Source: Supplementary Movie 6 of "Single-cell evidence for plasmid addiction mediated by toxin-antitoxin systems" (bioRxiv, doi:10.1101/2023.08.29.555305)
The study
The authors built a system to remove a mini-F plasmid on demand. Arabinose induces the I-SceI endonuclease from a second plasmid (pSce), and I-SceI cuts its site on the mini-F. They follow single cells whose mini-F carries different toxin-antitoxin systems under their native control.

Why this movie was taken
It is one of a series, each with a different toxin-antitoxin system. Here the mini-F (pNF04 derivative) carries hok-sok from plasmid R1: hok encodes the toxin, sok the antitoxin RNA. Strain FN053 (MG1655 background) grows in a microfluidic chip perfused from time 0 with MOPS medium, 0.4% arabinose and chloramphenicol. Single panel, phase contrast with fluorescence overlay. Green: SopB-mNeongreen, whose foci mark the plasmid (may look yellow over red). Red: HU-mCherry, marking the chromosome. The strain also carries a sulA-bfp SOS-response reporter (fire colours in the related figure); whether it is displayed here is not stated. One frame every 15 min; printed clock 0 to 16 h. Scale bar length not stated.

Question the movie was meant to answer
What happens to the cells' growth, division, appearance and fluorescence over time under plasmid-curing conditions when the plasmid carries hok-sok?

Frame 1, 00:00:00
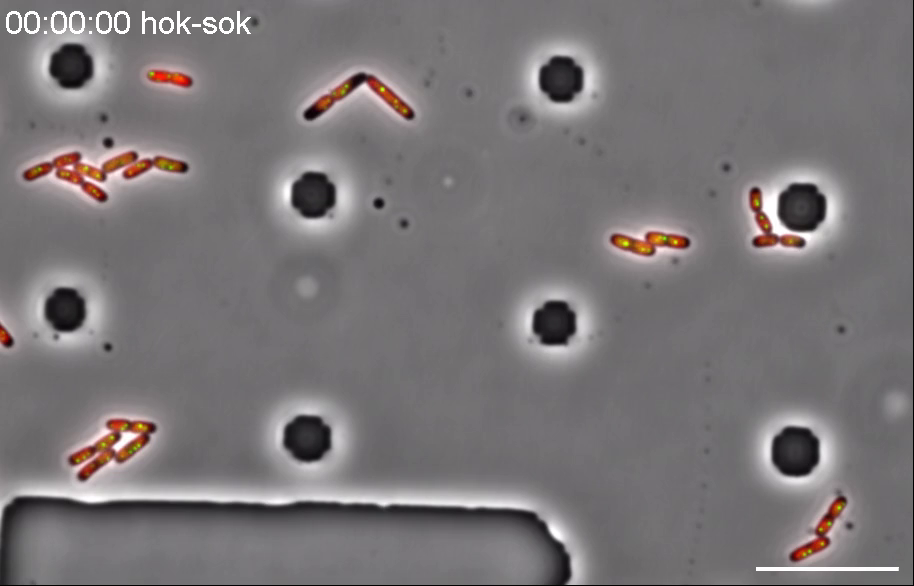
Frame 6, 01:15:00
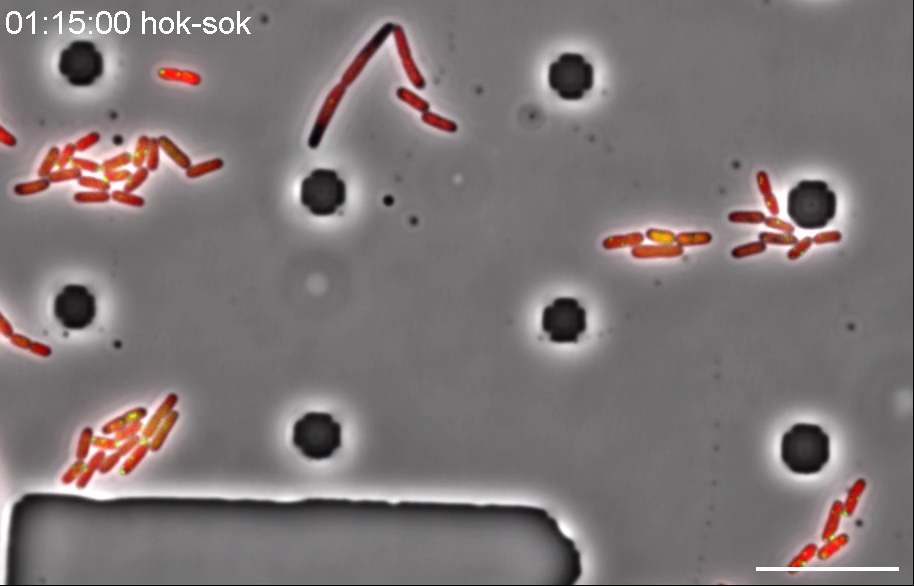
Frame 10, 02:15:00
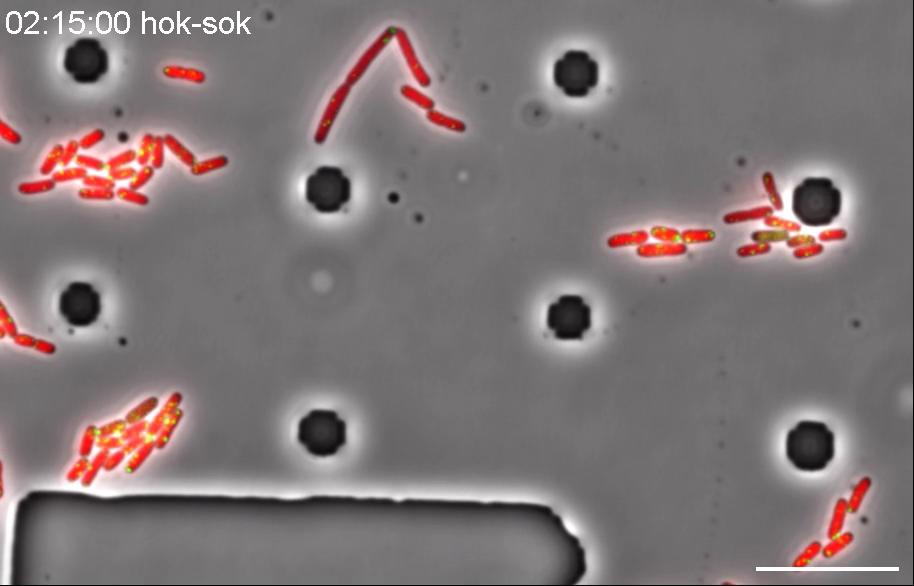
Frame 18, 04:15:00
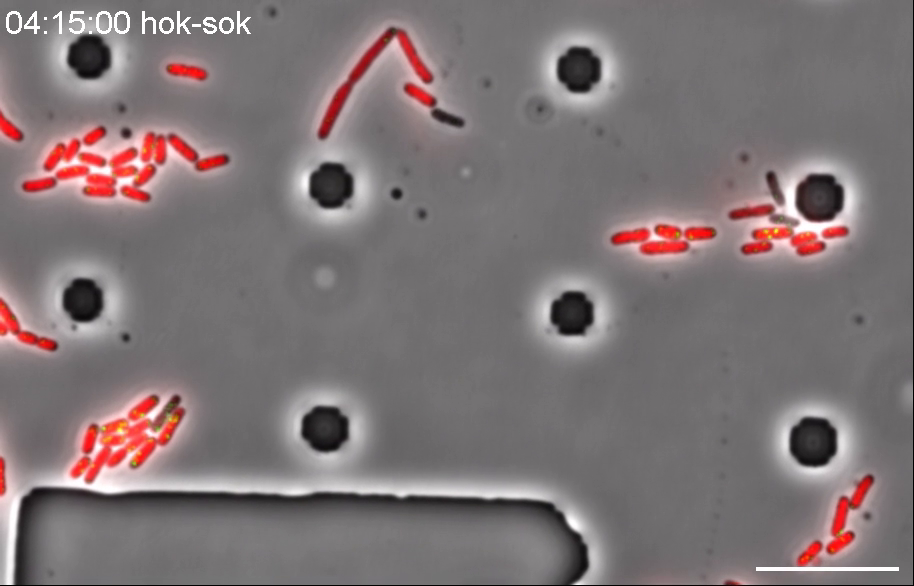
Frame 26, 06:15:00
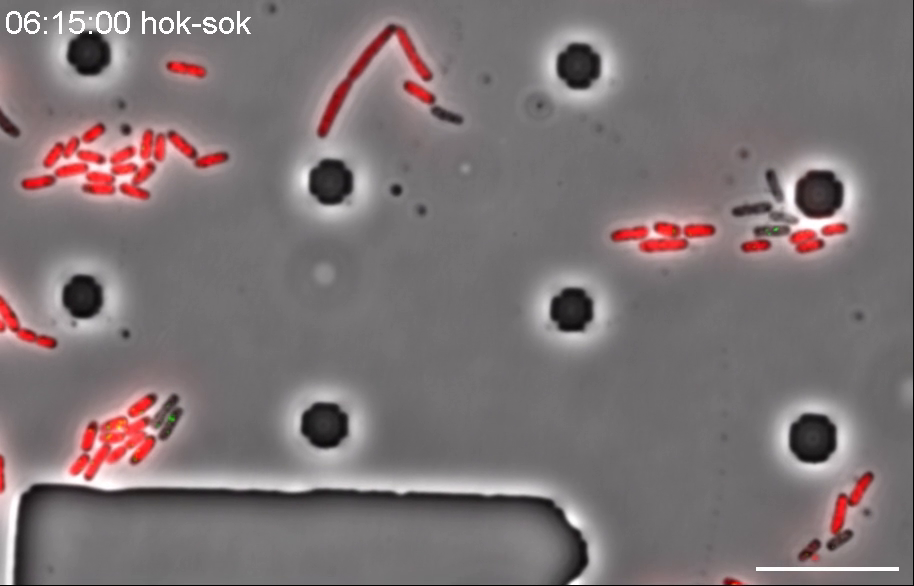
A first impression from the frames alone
SopB goes diffuse, then gathers into new peripheral spots after the plasmid foci have gone. Seen: plasmid-like foci mostly give way to diffuse SopB by about 01:00, then bright spots more than double by 01:30, many at cell edges. According to the earlier notes, empty-vector cells in the companion movie form none after focus loss. Inference: aggregation after energy collapse is likely, but condensation of SopB without its centromere site, membrane attachment, or residual plasmid is possible. SopB is a CTP-dependent ParB-family protein, so nucleotide depletion could change its assembly specifically rather than through general aggregation. It also warns that a SopB spot is not always a plasmid under toxin stress.

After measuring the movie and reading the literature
Plasmid-marker protein clumps at edges of Hok-poisoned cells
After the plasmid is cut and the Hok toxin stops growth, most cells carry fixed green spots of the plasmid-marking protein, about a third of them at the cell edge, as the authors themselves report; a fully diffuse stage in between was counted in only a minority of tracked cells.

The mechanism is untested: no DNA label, aggregate marker or energy reporter was imaged. And one part of the claim came out weaker than it looks. When 26 cells were tracked over frames 5-13, only 3 to 7, depending on threshold, went from no detected spot to a lasting one, and 9 to 18 never reached zero. The passage through a diffuse state is visible by eye in some cells, but it is not shown for most.

What is seen is a change in where SopB sits. At frame 1 all 21 measured cells carry spots, on the long axis. At frame 6, 24 of 35 do, and at frame 9, 30 of 32. Spots at a side or pole rise from 7 of 155 at frames 1-3 to 93 of 288 at frames 7-13, so "many" is right but two thirds lie elsewhere. Per cell, the relative distance from the axis goes from 0.20 to 0.41 (21 vs 30 cells, p = 0.0003, one field). The late spots barely move: 79-97% are refound next frame, against 29-40% early, though the end of growth helps. The reported doubling holds only at a strict threshold. Four spots were still detected at frame 25 in cells that had lost their red label.

The same detector sees the starting foci in five other movies and then watches them go. At frame 9, cells with a spot number 2 of 35 without a toxin system, 0 of 26 for ccdAB, 3 of 10 for parDE, 2 of 15 for vapBC and 4 of 101 for phd-doc. None of 8 vapBC and 46 phd-doc tracked cells gained a lasting spot. Plasmid loss with stopped division is therefore not sufficient. With one hok-sok movie, repetition could not be tested.

The likeliest cause is membrane damage and energy loss leading freed SopB to aggregate or stick at the periphery. This is inference from HokB and TisB, and from SopB being diffuse without its centromere. Hidden plasmid, trapping and SopB-specific assembly remain open.

It is not new. The preprint says growth arrest was "followed by congregation of SopB-mNeongreen fluorescence on the edges of the cells" and cites this movie, as does the published paper. Fig. 5C is too small to add much, and Supplementary Fig. 5 is not among the files supplied. Only the counts and the comparison across toxins are added. The warning that a SopB spot under Hok may not be a plasmid is reasonable but unproven.

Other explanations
(1) SopB-specific assembly without its centromere, e.g. through changed nucleotide (CTP) state: about 12%; nothing here tests it, and SopB without sopC is evenly diffuse in healthy cells (PMC7205306). (2) Trapping at a damaged membrane or exclusion by a contracting nucleoid or cytoplasm: about 13%. For: red retracts from a pole that keeps its spot (one clear cell). (3) Residual or re-seen plasmid: about 12%, raised after the tracking. For: spots per cell return only to about the starting number, 9-18 of 26 tracked cells never reach zero, and about two thirds of late spots are not at the edge. Against: shift to the edge, fixity, and progressive loss of spots in the five other movies (phd-doc 34/34 cells at frame 1 to 1/120 at frame 13). (4) Display, drift or focus artefact: about 3%; green-only view, drift correction and controls argue against it.

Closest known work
Nearest: PMC10899753 (opened, passages), the published source paper, which states the gathering of SopB at the edges for this same movie. Left as new: only numbers (edge share, fixity, comparison with five other movies). PMC11575346 (opened, passages): membrane toxin TisB causes ATP depletion and aggregates in E. coli; other toxin, IbpA marker. PMC6094483 (opened, passages): HokB pores, depolarisation, ATP leakage; no protein spots in the passages read. PMC7205306 (opened, passages): SopB diffuse without sopC; no toxin. PMC8357417 (not opened, abstract opening only): CTP and parS in F ParB complexes.

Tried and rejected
Whole-field distance transform: uninformative in merged colonies. Strict segmentation: too few early cells, replaced by watershed. Tracking for a diffuse stage: supports it in only 3-7 of 26 cells. Late frames with the fire-coloured SOS overlay are unreliable for green minus blue: ccdAB counts jump at frame 17 and parDE counts rise at frames 13-17; those were not used. Searches for ParB clustering after energy loss or membrane damage gave no paper titled for it, which is not proof of absence.

